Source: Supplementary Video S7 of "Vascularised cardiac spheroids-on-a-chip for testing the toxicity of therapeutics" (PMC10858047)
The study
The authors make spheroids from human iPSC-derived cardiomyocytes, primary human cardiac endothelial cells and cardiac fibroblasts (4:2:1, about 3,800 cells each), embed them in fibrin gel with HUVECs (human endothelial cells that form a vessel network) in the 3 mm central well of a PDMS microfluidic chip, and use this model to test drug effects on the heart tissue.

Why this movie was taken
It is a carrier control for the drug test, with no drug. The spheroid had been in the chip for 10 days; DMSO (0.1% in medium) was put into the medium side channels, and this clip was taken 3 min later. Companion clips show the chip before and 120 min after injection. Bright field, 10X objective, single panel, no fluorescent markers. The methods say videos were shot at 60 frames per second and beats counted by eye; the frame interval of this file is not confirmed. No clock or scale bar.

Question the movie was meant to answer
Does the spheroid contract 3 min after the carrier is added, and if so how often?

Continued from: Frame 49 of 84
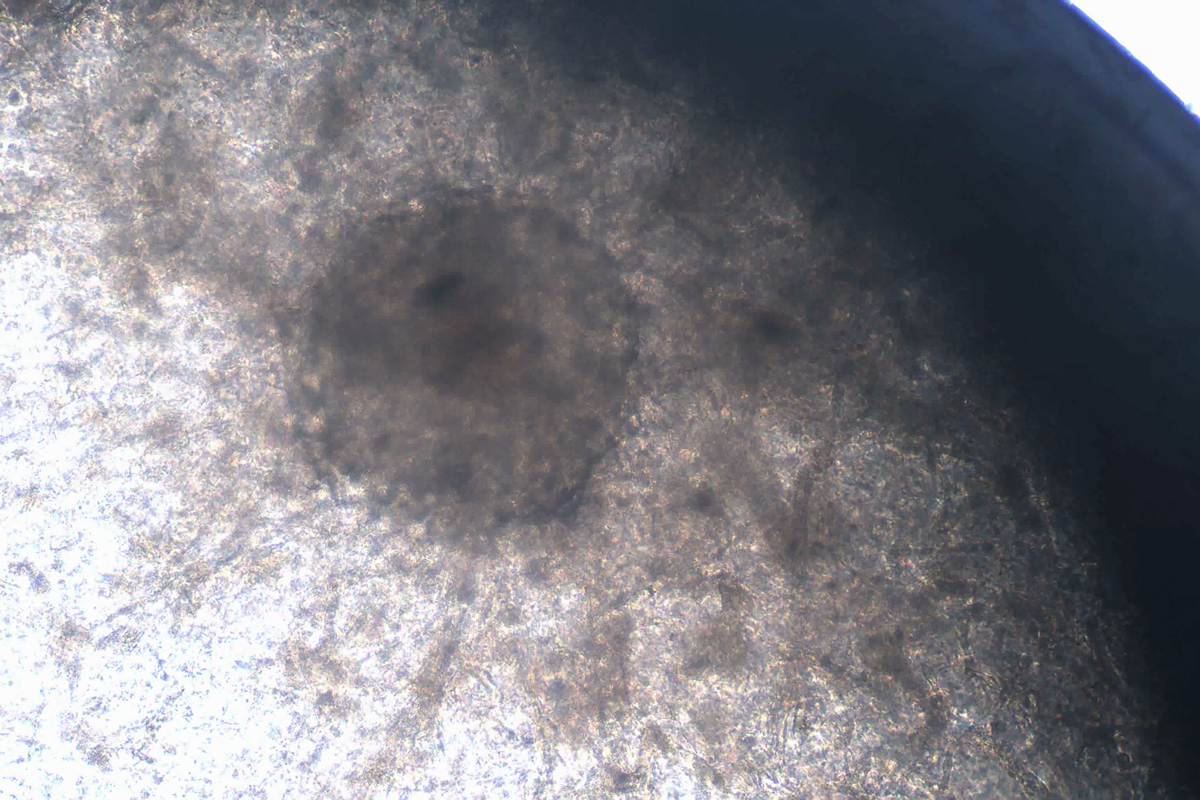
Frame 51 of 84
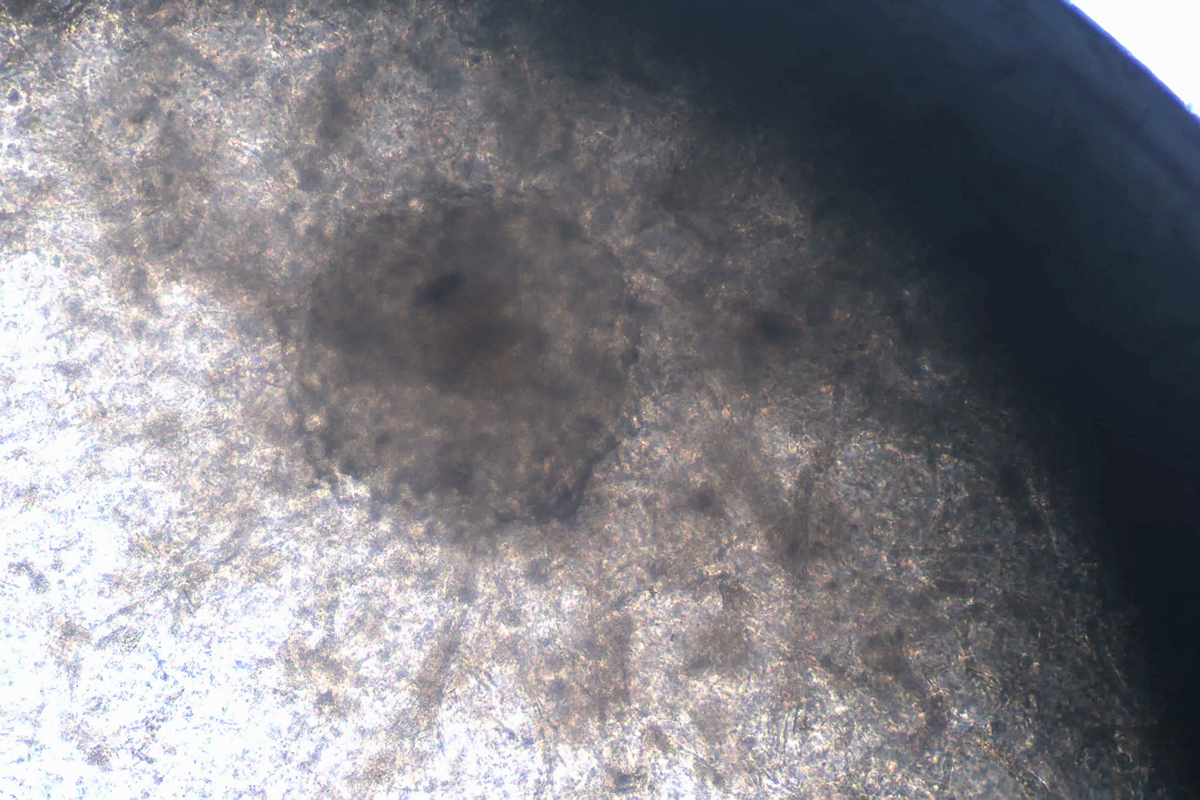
The spheroid relaxes from its contraction at frame 49. The gel moves outward again at frame 50 and is mostly back by frame 51, the bright gap beside the lower left margin cells widens, and the lower right edge sharpens. The margin is returning outward with the gel, so the sharper edge does not mean a new shortening.

Calcium re-uptake lets the cross-bridges detach, and the fibrin stores part of the work of each contraction and gives it back as recoil. The release again takes a few frames and leaves the tissue close to its earlier resting shape. An incomplete return would point to raised resting calcium or to a lasting contracture, as some toxic compounds produce; none is visible here. Relaxation so far looks as complete as in the earlier beats. This fits a tissue that tolerates the carrier over these minutes, though only a comparison with untreated beating could show a change in rate or speed.

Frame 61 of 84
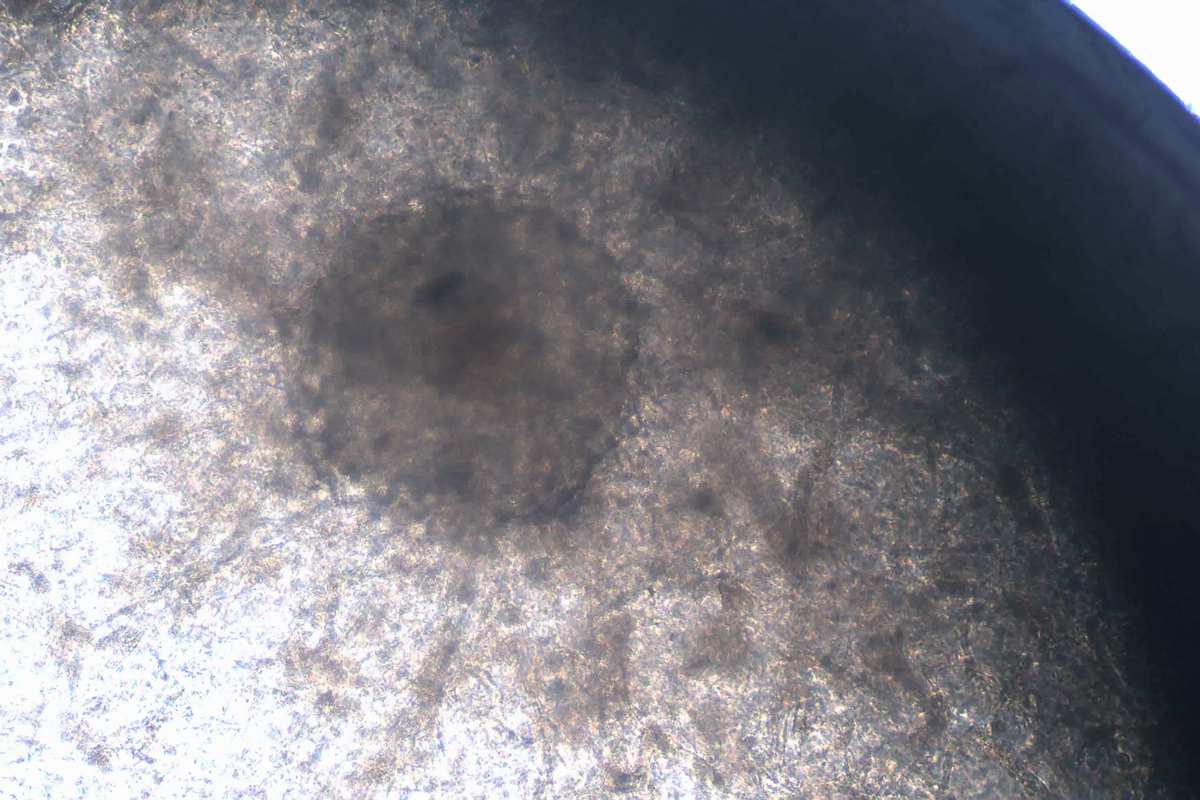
The spheroid rests after its last beat and then contracts again. From about frame 53 to 58 the margin cells, the lower right edge and the gel hold their resting positions. The gel starts inward at frames 59 and 60 and is pulled by about 0.5% of the spheroid's radius at frame 61, when the gap at the lower left margin narrows, the bright cell there fades and the lower right edge shifts.

The pause of several frames is diastole: sarcomeres stay relaxed while pacemaking cardiomyocytes depolarise slowly toward threshold. The stroke then arrives 12 frames after the one at frame 49, with nearly the same travel, so neither the pacing nor the strength of contraction is visibly changing. The pull reaches well beyond the margin, to gel about three spheroid radii from its centre, which shows that the fibrin and its cells are mechanically tied to the heart tissue. The HUVEC network there is probably stretched with every beat, although bright field cannot single it out.

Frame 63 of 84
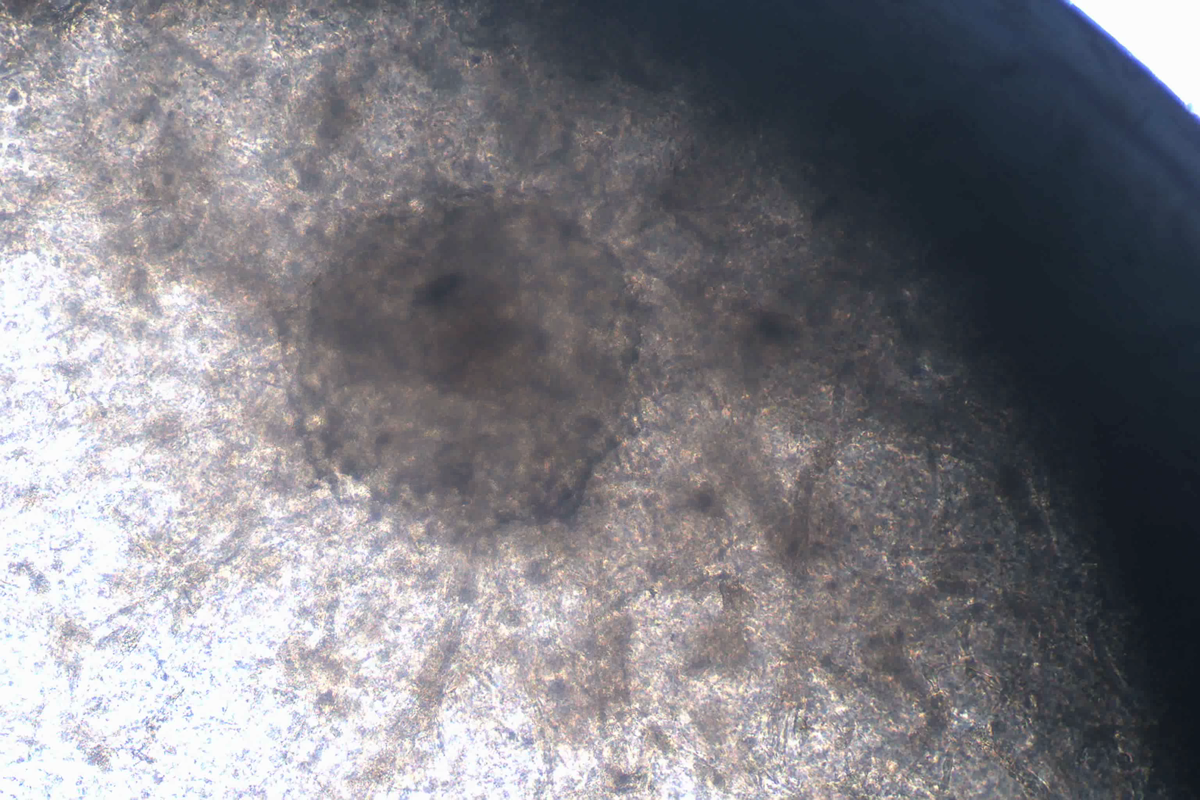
The spheroid is relaxing, not starting a contraction: its stroke peaked at frame 61. At frames 62 and 63 the gel moves back outward on most sides, the bright gap beside the lower left margin cells reopens, and the left outline and lower right edge become crisp as the tissue slows.

This is the fall of calcium in the cardiomyocytes seen through its mechanical result: cross-bridges detach and the fibrin recoils. Margins change on several sides at once because the cells, coupled by gap junctions, were shortening together and now lengthen together. Relaxation in the same few frames around the spheroid argues against separate groups of cells beating out of step, at least at this time resolution. About three quarters of the inward travel is recovered within two frames, as after the beat at frame 49. The steady form of the beat gives no sign that 0.1% DMSO in the side channels is slowing relaxation across these beats; a difference from untreated tissue cannot be judged from this clip alone.

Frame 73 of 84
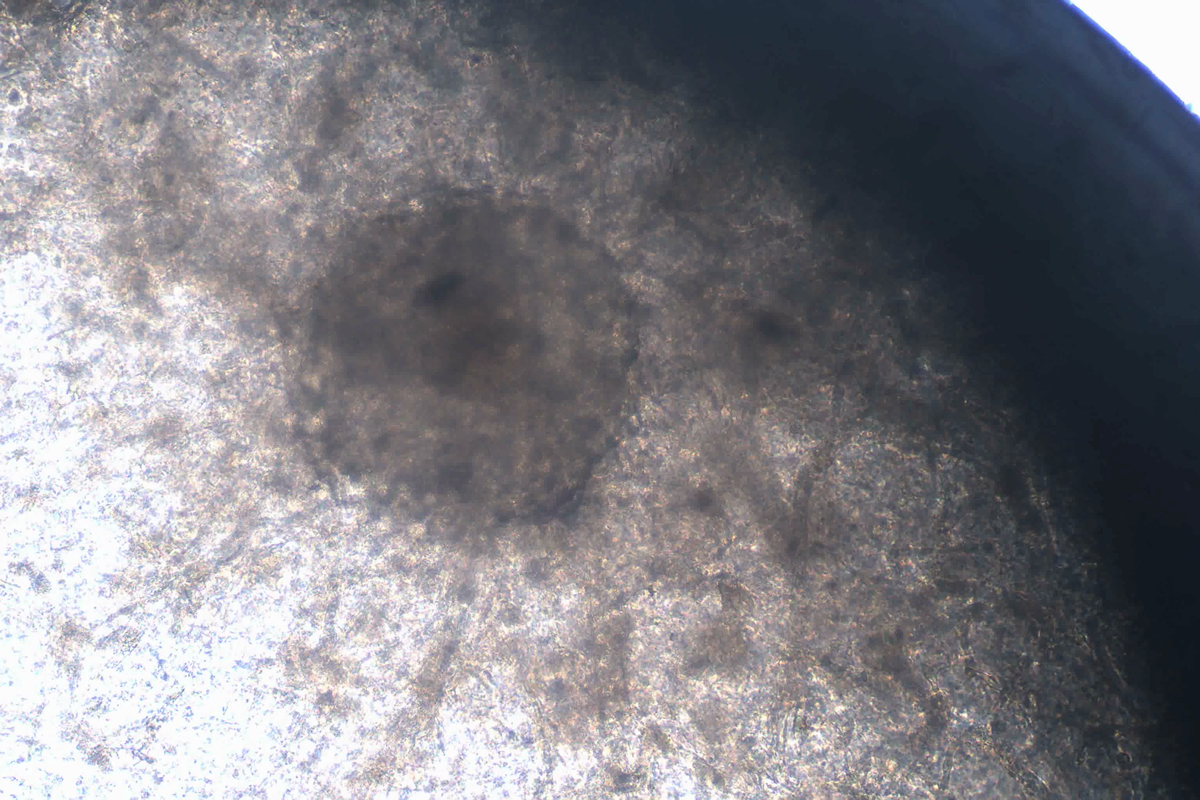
The spheroid finishes relaxing, rests and contracts again. From about frame 66 to 71 the gap at the lower left margin, the margin cell beside it and the gel keep their resting positions. The inward pull begins at frame 72 and reaches about 0.6% of the spheroid's radius at frame 73, with the gel converging from most sides while the gap shrinks and the lower right edge shifts.

This is the sixth contraction peak in the clip, after those at frames 12, 24, 36 to 37, 49 and 61. The intervals are all 12 to 13 frames, and the travel varies by only about a tenth. Such regularity is expected when one pacemaking group captures all coupled cardiomyocytes on every cycle, and there is no dropped or extra beat. If the file ran at 60 frames per second the rate would be close to 300 per minute, against about 48 per minute reported for single iPSC-derived cardiomyocytes [PMC3356329], so the playback interval is probably longer than stated. The tissue is beating 3 min after the carrier.

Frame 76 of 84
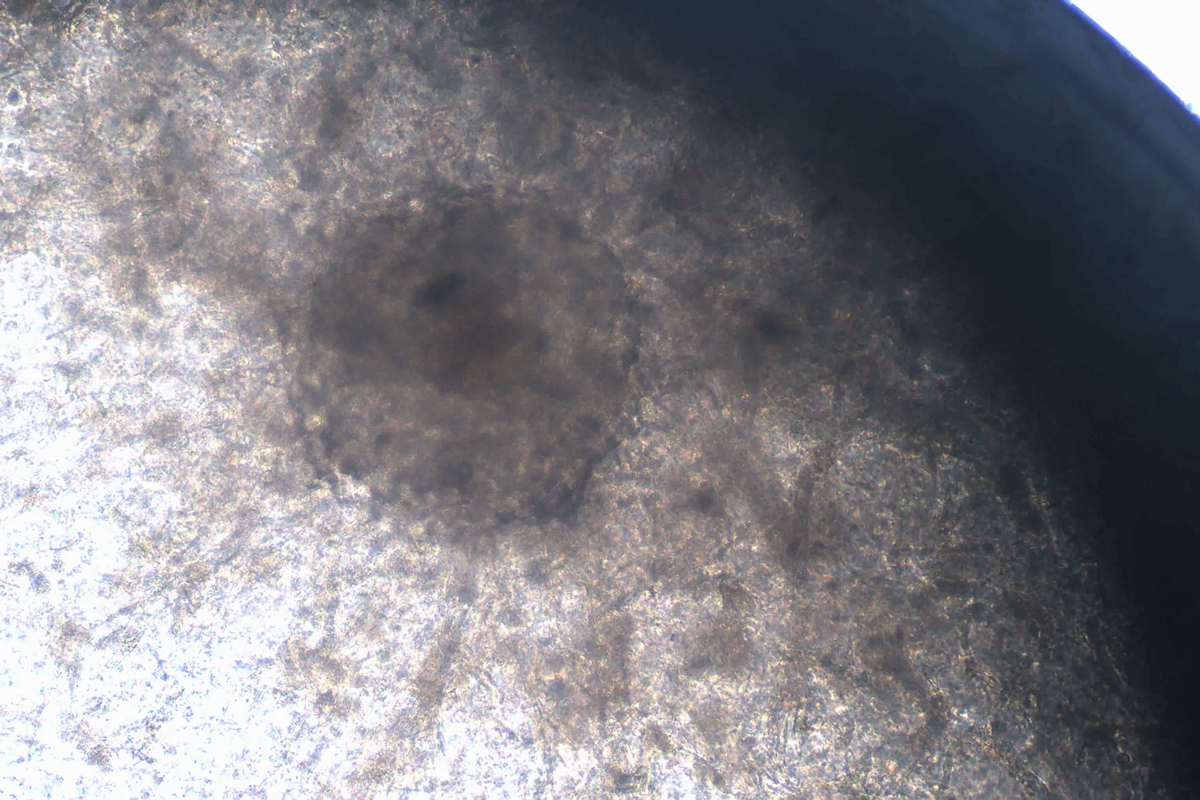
The spheroid is relaxing after its sixth contraction peak. From frame 74 to 76 the gel moves outward in steps and regains most of its resting position, the bright gap at the lower left margin widens, and the lower right edge sharpens. The margin is not moving inward in these frames.

As calcium returns to the sarcoplasmic reticulum the cardiomyocytes lengthen, helped by recoil of the stretched fibrin. The first recovery is followed by a pair of nearly identical frames before the next step, so the stepwise look comes from repeated frames rather than from the muscle. The course matches the earlier relaxations, without lingering tension or a second small stroke that would suggest an early afterbeat. Relaxation this complete between beats means that the tissue has time to refill its calcium stores, which fits the unchanged travel from one beat to the next. The rhythm remains steady and the only missing piece for a rate in beats per minute is the true frame interval.

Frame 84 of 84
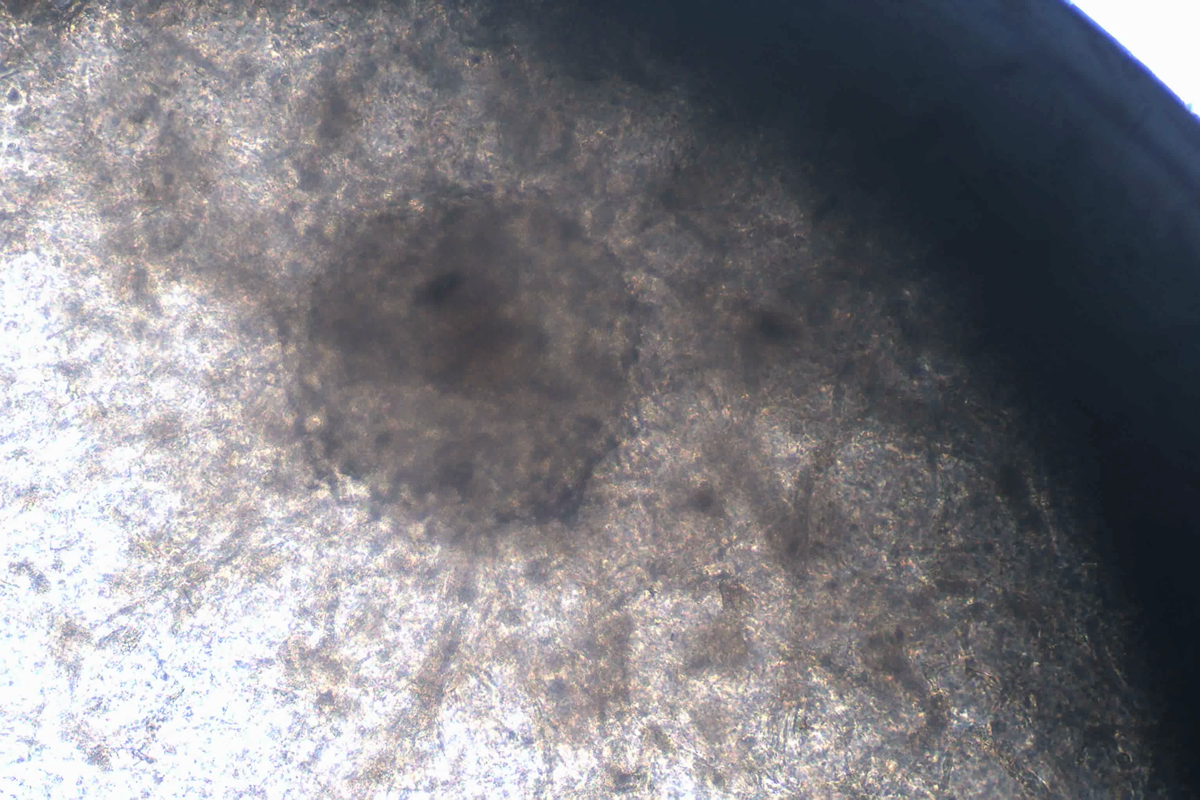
The spheroid completes its relaxation, rests from about frame 78 to 83, and probably begins another contraction as the clip ends. The gel eases outward a little until frame 82, and in frame 84 it moves slightly inward again on most sides, like the first small pull of the earlier beats. The clip stops before a main stroke.

Across the movie the tissue makes six full contraction peaks, at frames 12, 24, 36 to 37, 49, 61 and 73, after the tail of an earlier one at the start. The interval is 12.2 frames with little variation, and each beat draws the nearby gel inward by 0.5 to 0.6% of the spheroid's radius before releasing it. Cardiomyocytes therefore still pace, conduct, shorten and relax as one tissue 3 min after the carrier. The stated 60 frames per second would make this about 295 beats per minute, implausibly fast; 15 frames per second would make it about 74. The rate in real time stays open, and an effect of DMSO needs clips with the same confirmed frame interval.

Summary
The spheroid is a small heart tissue embedded in fibrin with HUVECs, and in this clip it beats. In such tissue, pacemaking cardiomyocytes trigger their neighbours through gap junctions, calcium release shortens the sarcomeres, and calcium re-uptake relaxes them. The movie shows none of these molecular steps; it shows the resulting movement.

Six contractions peak at frames 12, 24, 36 to 37, 49, 61 and 73. The clip opens on the tail of an earlier one and probably ends on the start of another. In each beat the gel converges on the spheroid from most sides, with a small first pull for one or two frames, a fast main stroke, and a release over two to four frames. About six quiet frames follow. The travel is small, about 0.5 to 0.6% of the spheroid's radius in the nearby gel, and nearly equal in every beat. The bright gap at the lower left margin narrows in contraction and reopens in relaxation. Video encoding also steps every twelve frames and blurs some strokes, but it cannot make gel converge on the spheroid.

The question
The spheroid contracts 3 min after the carrier was added, once every 12.2 frames, with intervals of 12 to 13 frames and no dropped or extra beat. The number per minute depends on the frame interval, which is not confirmed. At 60 frames per second it would be about 295 per minute, which is implausible; at 15 it would be about 74. Single iPSC-derived cardiomyocytes beat about 48 times per minute, each beat lasting about 0.26 s at half height [PMC3356329]. Nearly identical frames recur about every four frames, so the file was probably resampled.

In the companion clips the tissue beats every 6.0 frames before injection and every 6.5 frames at 120 min. If all three files share one frame interval, beating at 3 min is about half as fast and largely recovers by 120 min. The beats at 3 min are also about 1.5 times as long in frames, so a different frame interval could explain part of this. Whether DMSO, medium exchange, cooling or handling slowed the tissue cannot be told from these clips.

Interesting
The contraction is uneven around the spheroid. The right side travels most, about 1% of the radius, while the lower left margin cells slide along the edge and close the gap beside them. Cardiomyocytes may be unevenly placed or coupled, or fibrin may restrain one side. Confidence is moderate for the pattern and low for its cause. Calcium imaging with uncompressed motion tracking, then troponin and connexin 43 staining, would test this.

The pull reaches gel about three spheroid radii from the centre, falling with distance. The heart tissue is therefore mechanically tied to its matrix, and any HUVEC vessels there are probably stretched with every beat. Confidence is high for the movement and low for any vessel response. Labelled HUVECs and dextran perfusion would show whether lumens change with the beat.

The spheroid has a persistently darker centre with a discrete dark spot that moves little. Thickness is the simplest explanation, but dense matrix or dying, oxygen-starved cells could contribute, and compression may hide movement there. Viability and hypoxia dyes with optical sections would separate these.

